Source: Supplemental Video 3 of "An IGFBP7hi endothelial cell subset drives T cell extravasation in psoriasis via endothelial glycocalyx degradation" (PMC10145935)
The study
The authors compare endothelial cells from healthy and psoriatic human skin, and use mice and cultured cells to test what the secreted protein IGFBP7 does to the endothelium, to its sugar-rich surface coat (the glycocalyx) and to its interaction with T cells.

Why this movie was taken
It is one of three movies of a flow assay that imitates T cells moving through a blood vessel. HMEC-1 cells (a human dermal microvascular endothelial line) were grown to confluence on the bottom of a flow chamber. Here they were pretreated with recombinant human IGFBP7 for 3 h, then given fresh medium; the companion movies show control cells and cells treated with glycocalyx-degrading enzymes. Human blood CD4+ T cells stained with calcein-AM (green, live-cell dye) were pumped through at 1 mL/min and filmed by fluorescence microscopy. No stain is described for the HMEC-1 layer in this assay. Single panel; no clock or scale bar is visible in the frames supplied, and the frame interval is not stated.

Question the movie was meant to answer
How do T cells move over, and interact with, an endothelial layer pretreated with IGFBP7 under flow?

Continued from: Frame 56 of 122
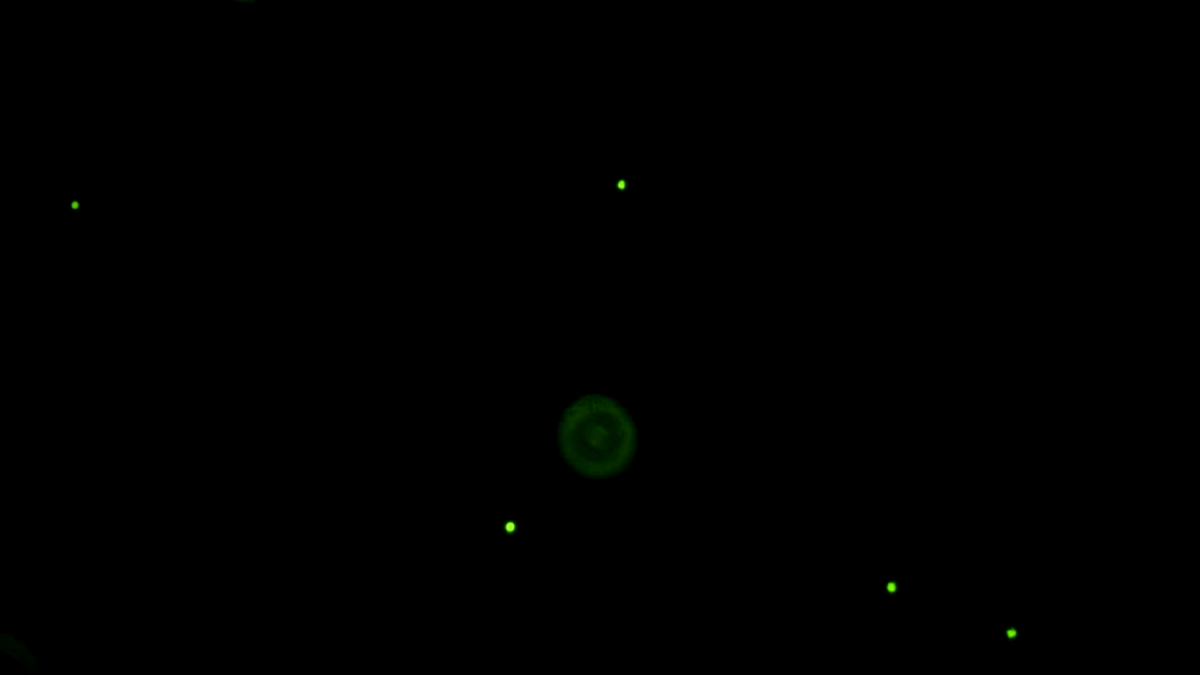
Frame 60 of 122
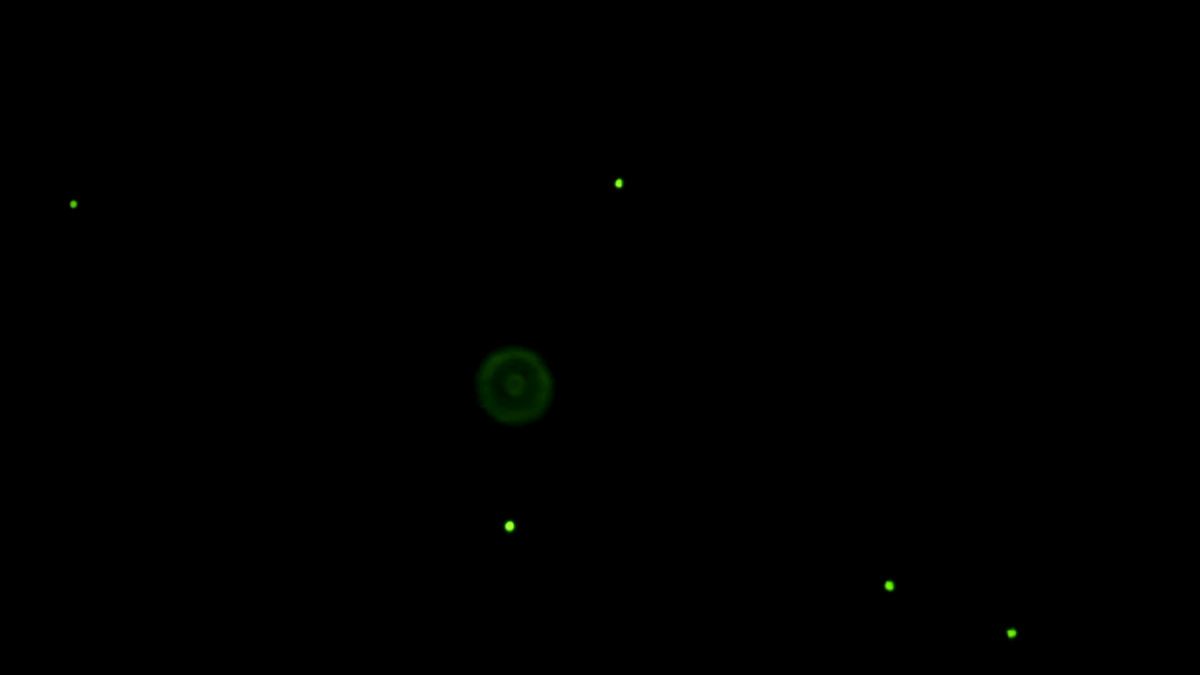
The T cells near the endothelium keep their separate behaviours: four creep at two paces and one stays arrested. The two faster creepers each move downstream by about a third of a diameter over this double-length interval, close to their earlier pace. The cell farthest downstream covers about a quarter of a diameter and the central cell about a tenth, while the cell farthest upstream does not measurably move. Steady drag on an arrested cell probably loads its bonds without breaking them. The creepers show no complete pause or large jump here, so they could be rolling through many short-lived bonds or drifting just above the glycocalyx.

The remaining free cell travels about ten diameters at a nearly steady rate, over thirty times the faster creepers' displacement, and its blur is almost unchanged, so it shows no sign of being slowed by the HMEC-1 surface. The very faint cell at the corner has gone without crossing the field. No sharp cell is captured or released, so the retained group is stable, but IGFBP7's effect cannot be read from this interval.

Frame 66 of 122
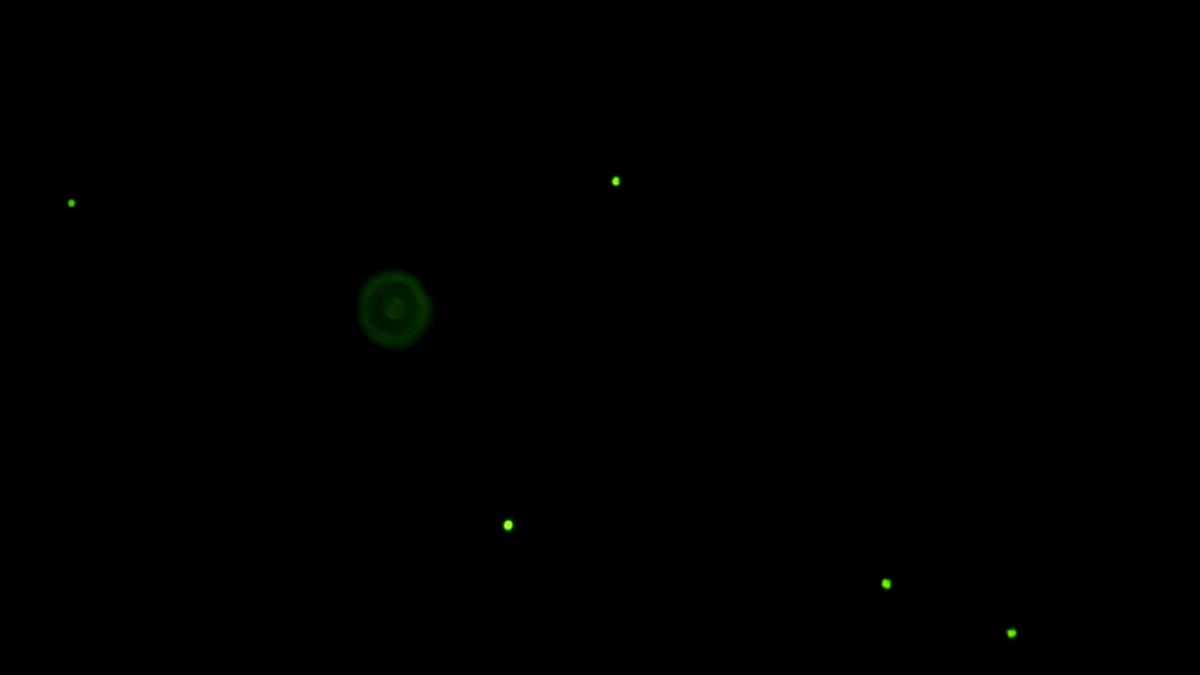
The T cells near the endothelium span a range, from arrest to slow creep. Over this triple-length interval the two faster creepers move downstream by about 0.4 of a diameter, at or slightly below their earlier pace. The cell farthest downstream and the central cell shift about half as far in the same direction, as they have been doing. Only the cell farthest upstream shows no movement, as expected if stable bonds still balance drag.

The central slow cell looks larger than the faster creepers. An unbound cell skimming the wall should drift faster if it is larger, so its lag modestly favours bond-mediated braking. Its brightness may exaggerate its size, and differing gaps above the glycocalyx remain possible; the other slow creeper is the smallest of the group, so its lag says nothing either way.

The free cell covers about fifteen diameters in all, nearly forty times the faster creepers' displacement, with little change in blur; it is not settling. The picture holds still for part of the interval and all moving cells then jump together, so that pause belongs to the recording and not to adhesion. No capture or release occurs.

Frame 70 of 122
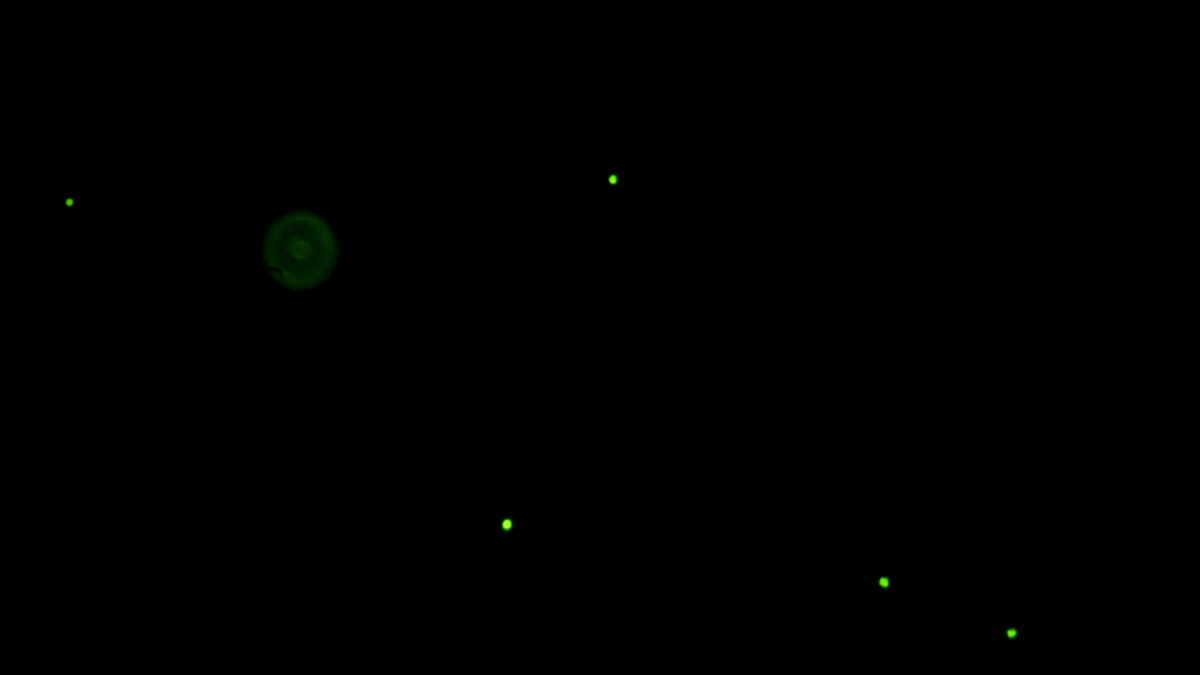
The T cells near the endothelium keep their graded motility, so the differences between them look persistent. The two faster creepers move downstream by about a third of a diameter. The cell farthest downstream shifts about two thirds as far and the central cell about half as far. The cell farthest upstream still does not move, so its bonds are probably resisting drag. If the slower cells are rolling, they may engage more ligands or release bonds more slowly than the faster ones. Different gaps above the glycocalyx could also produce this ranking, but not easily the complete arrest.

The free cell covers over ten diameters, more than thirty times the faster creepers' displacement, with unchanged blur. Its second half-step is about a quarter longer than its first, and all four creepers lengthen their steps with it. Something common to the whole field therefore changed, most simply uneven frame timing, or else pump pulsation; tethering of one cell would not do this. No capture or release occurs, so IGFBP7's effect remains unjudged.

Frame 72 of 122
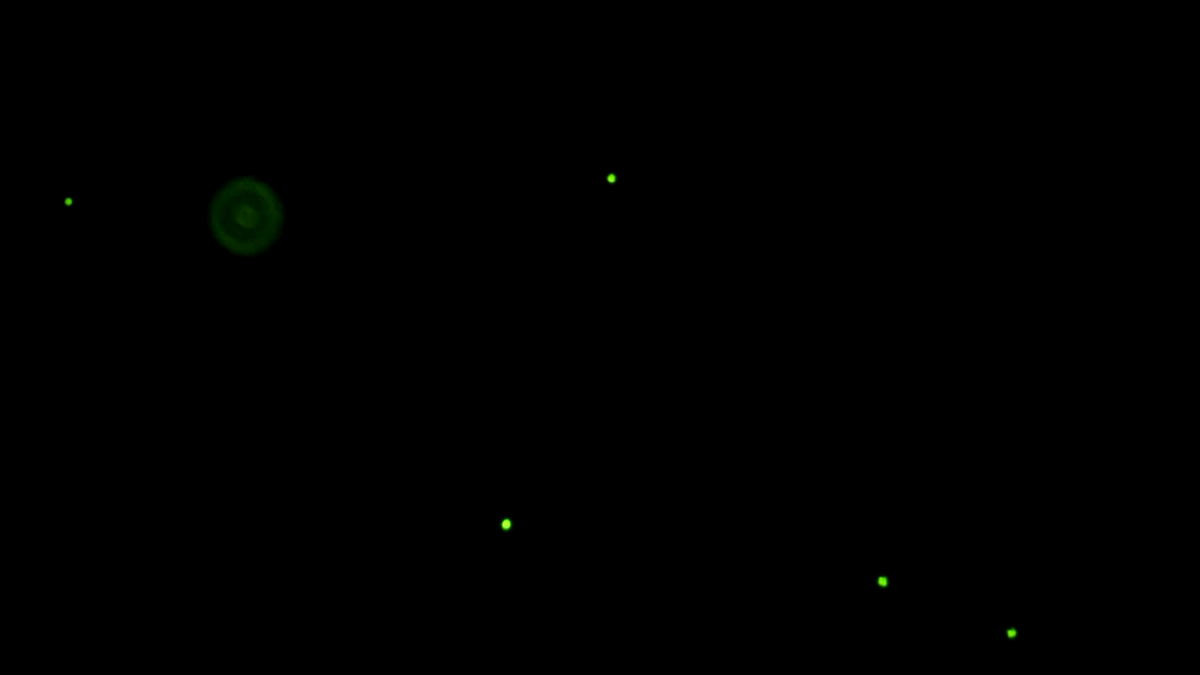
The T cells near the endothelium keep their ranking, with no sign of arrest spreading or of release. The two faster creepers each move downstream by about a fifth of a diameter, their usual pace, and the cell farthest upstream still does not move. The cell farthest downstream moves by about a sixth of its diameter. The central cell shifts least, by well under a tenth, but in the same direction as before, so it is slow rather than newly arrested. Slow bond turnover would fit such behaviour, as would a closer approach to the surface.

The free cell covers about seven in-focus cell diameters, over thirty times the creepers' displacement and close to the longer half-step I noted last time. It has therefore not slowed as it nears the downstream retained cell, and its unchanged blur indicates that it remains above the reach of HMEC-1 adhesion receptors. IGFBP7's effect remains unjudged.

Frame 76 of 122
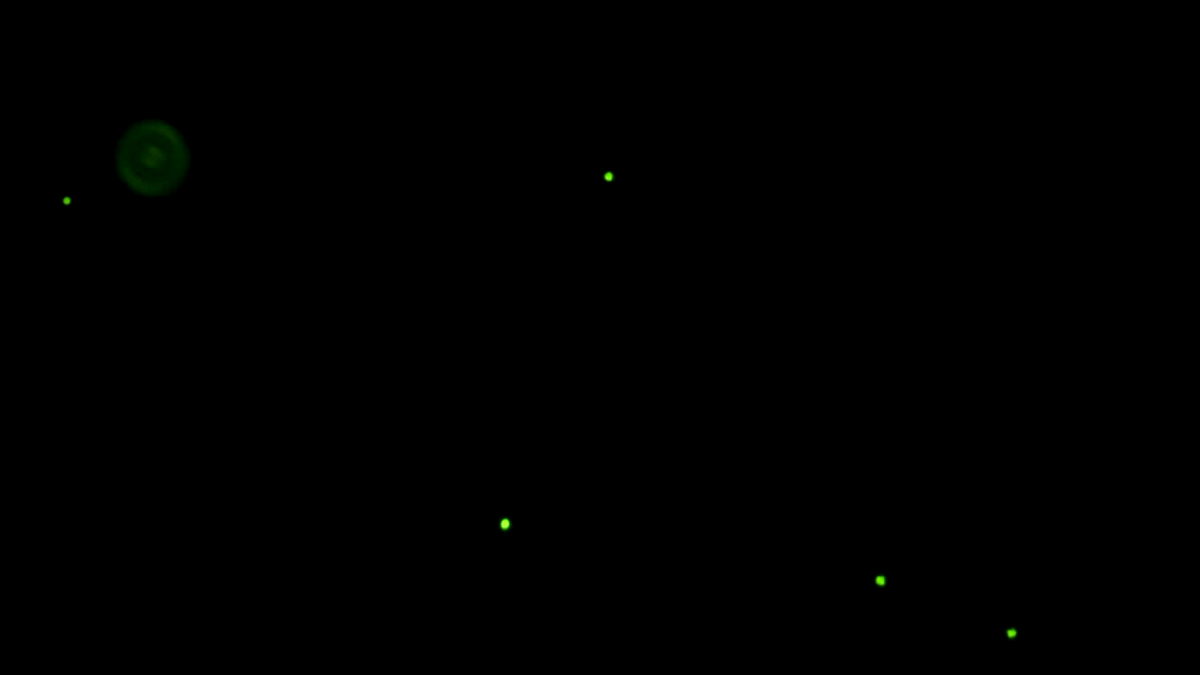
The T cells near the endothelium stay in their graded state while the remaining free cell is carried past without capture. The two faster creepers move downstream by about a quarter to two fifths of a diameter, the cell farthest downstream by about a quarter and the central cell by roughly an eighth. The cell farthest upstream stays put, so its bonds probably still balance drag.

The free cell covers about twelve diameters with unchanged blur, but its first half-step is about 40% longer than its second. This slowing is unlikely to be tethering, because all four creepers shorten their second half-step too, by roughly a fifth to a third. A change shared by cells in midstream and cells at the wall must come from outside them. The recent free-cell steps fall into only a long and a short size, about four to three, which fits uneven frame timing better than a pulsating pump. If flow had truly pulsed, this proportional response would have favoured unbound drift; because timing alone can produce it, it does not decide between drift and rolling. IGFBP7's effect remains unjudged.

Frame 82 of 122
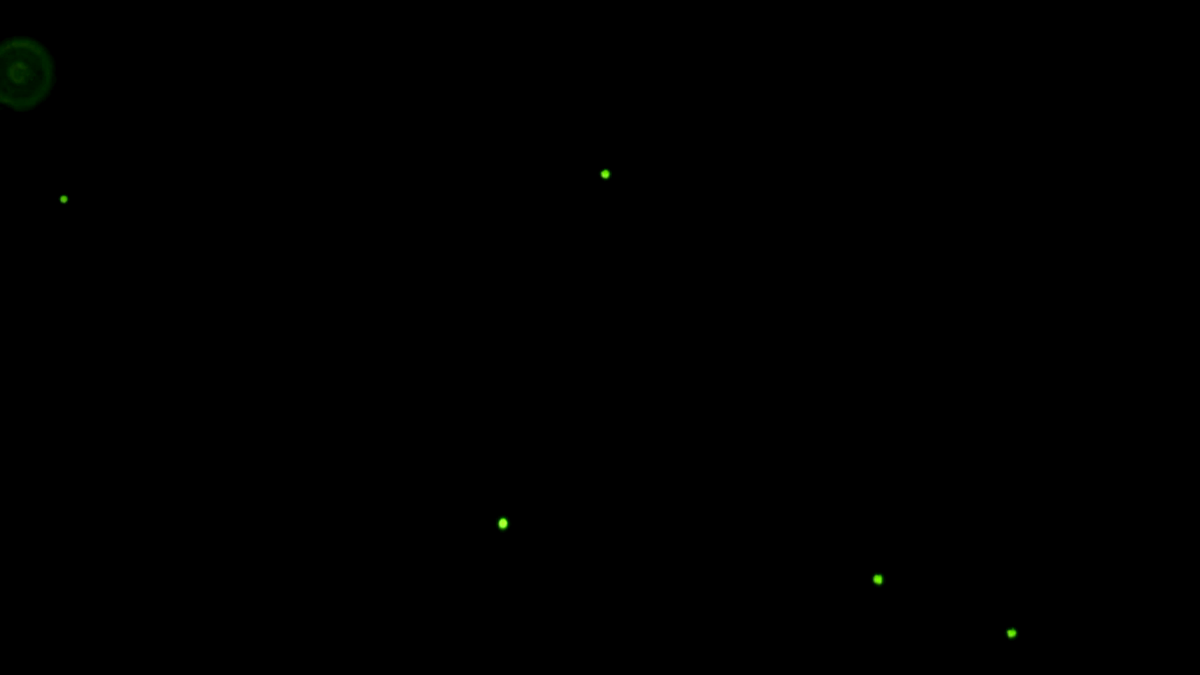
The T cells near the endothelium remain graded from arrest to slow creep, but their ranking now changes. The creeper in the middle of the field moves downstream by about half a diameter, and the cell farthest downstream by about the same fraction of its own smaller diameter, so it has quickened. The creeper nearest the arrested cell covers only about a third and slows through the interval, even as the free cell's last step lengthens. Neither flow nor frame timing can explain opposite changes in different cells. Shifting bond turnover in rolling would suit them better than steady wall drift, although local differences in the gap above an uneven endothelium could also contribute. The central cell covers about a fifth. The cell farthest upstream still does not move, so its bonds probably balance drag.

The free cell covers about sixteen diameters and is now leaving, its blur little changed. It passes the downstream retained cell without stopping or sweeping it away. Its last step is about a quarter longer than the two before, which argues further against tethering. No new T cell enters or is captured, so IGFBP7's effect on capture remains unjudged.

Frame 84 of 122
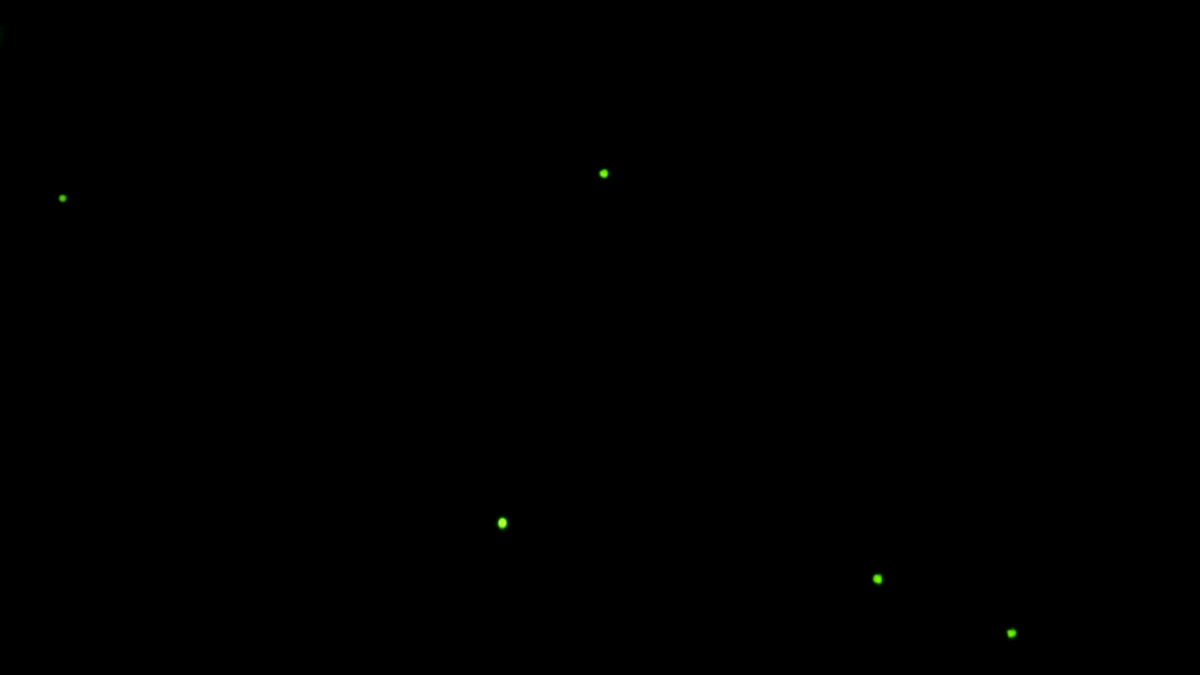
The last free T cell is leaving uncaptured, so only the five T cells near the presumed HMEC-1 surface remain. Just a sliver of its blurred rim is still in view, consistent with it keeping its recent pace past the farthest-downstream retained cell. Flow was therefore still running over this interval. Until another free cell enters, though, there is no passing tracer to show that drag continues, and stillness alone would be weaker evidence for adhesion.

None of the five detaches. The mid-field creeper and the cell farthest downstream each move by about a fifth of a diameter; the central cell moves less than a tenth, and the creeper nearest the arrested cell has slowed to even less. The cell farthest upstream still does not move. One cell slowing while others keep their pace fits changing bonds, or a locally closer surface, rather than a change in flow.

The same five have stayed in view since the first frame described, while every free cell that crossed was carried past. The assay here therefore shows persistence near the wall but no new recruitment. Stable or rapidly reforming bonds could maintain it, although near-wall drift is not excluded for the creepers. IGFBP7's effect remains unjudged.

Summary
This assay models a dermal microvessel: flow carries T cells over endothelium, and a cell slows or stops only if surface bonds outpace shear. Real time is unknown, and most images are shown twice, so only relative speeds carry meaning. T cells formed two populations. Out-of-focus, unbound cells crossed with the stream, and the more blurred moved about a third faster than the less blurred, as expected if they rode at different heights in a velocity gradient. None was captured.

Five sharp cells stayed near the presumed HMEC-1 surface, and four of them crept downstream from the first interval on. Between frames 34 and 84 they moved about four and a half, three, three and just under two diameters, while the cell farthest upstream did not move. The same five are present through all 122 frames; none detached, and the arrested one never moved. Stable bonds best explain the arrest. Fast-turnover bonds could explain the creep; near-wall drift is not excluded. The monolayer and its glycocalyx were never visible.

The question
Partly. T cells over IGFBP7-pretreated endothelium show three behaviours: free passage (frames 34–84), slow downstream creep of four cells (compare 34, 54, 70 and 84) and one sustained arrest in the same frames. The creepers lag the most blurred free cell roughly 35- to 80-fold, which fits rolling but does not prove it. I saw no new capture, detachment, spreading or transmigration. Slow downstream creep also occurs in the control and enzyme-treated movies, so creep itself is not specific to IGFBP7. I saw lasting arrest only here, but it is one cell of five, against only two or three cells followed in each companion, and focus and exposure appear to differ between movies. These clips cannot show whether IGFBP7 raised adhesion or thinned the glycocalyx.

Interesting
1. The creepers change speed independently of the flow. The neighbour just downstream of the arrested cell roughly doubled its pace at about frame 46, then slowed again by 84; the cell farthest downstream quickened near frame 78; the central cell roughly doubled or more around frames 90–102. I am fairly sure of these changes, because free cells or the other creepers did not change with them. They favour varying bonds, or an uneven surface, over drift at a fixed height. Compare with T-cell-sized inert beads, block selectins or VLA-4, and film faster to look for pauses.

2. Two creepers quickened just as a free cell's image passed over them (frames 34–36 and 44–46). The passing cell might disturb the flow or the bonds below, but the central cell quickened with no free cell in view, so this may be coincidence. Confidence is low; many tracked passages would test it.

3. The first of those creepers and the arrested cell lie only about twelve diameters apart, yet behave differently. Local ligand or glycocalyx patches, or different T-cell activation, could explain this. The difference is clear, its cause a guess. Stain heparan sulfate, ICAM-1 and VCAM-1 beneath tracked cells, type their integrin activation, and raise shear stepwise.

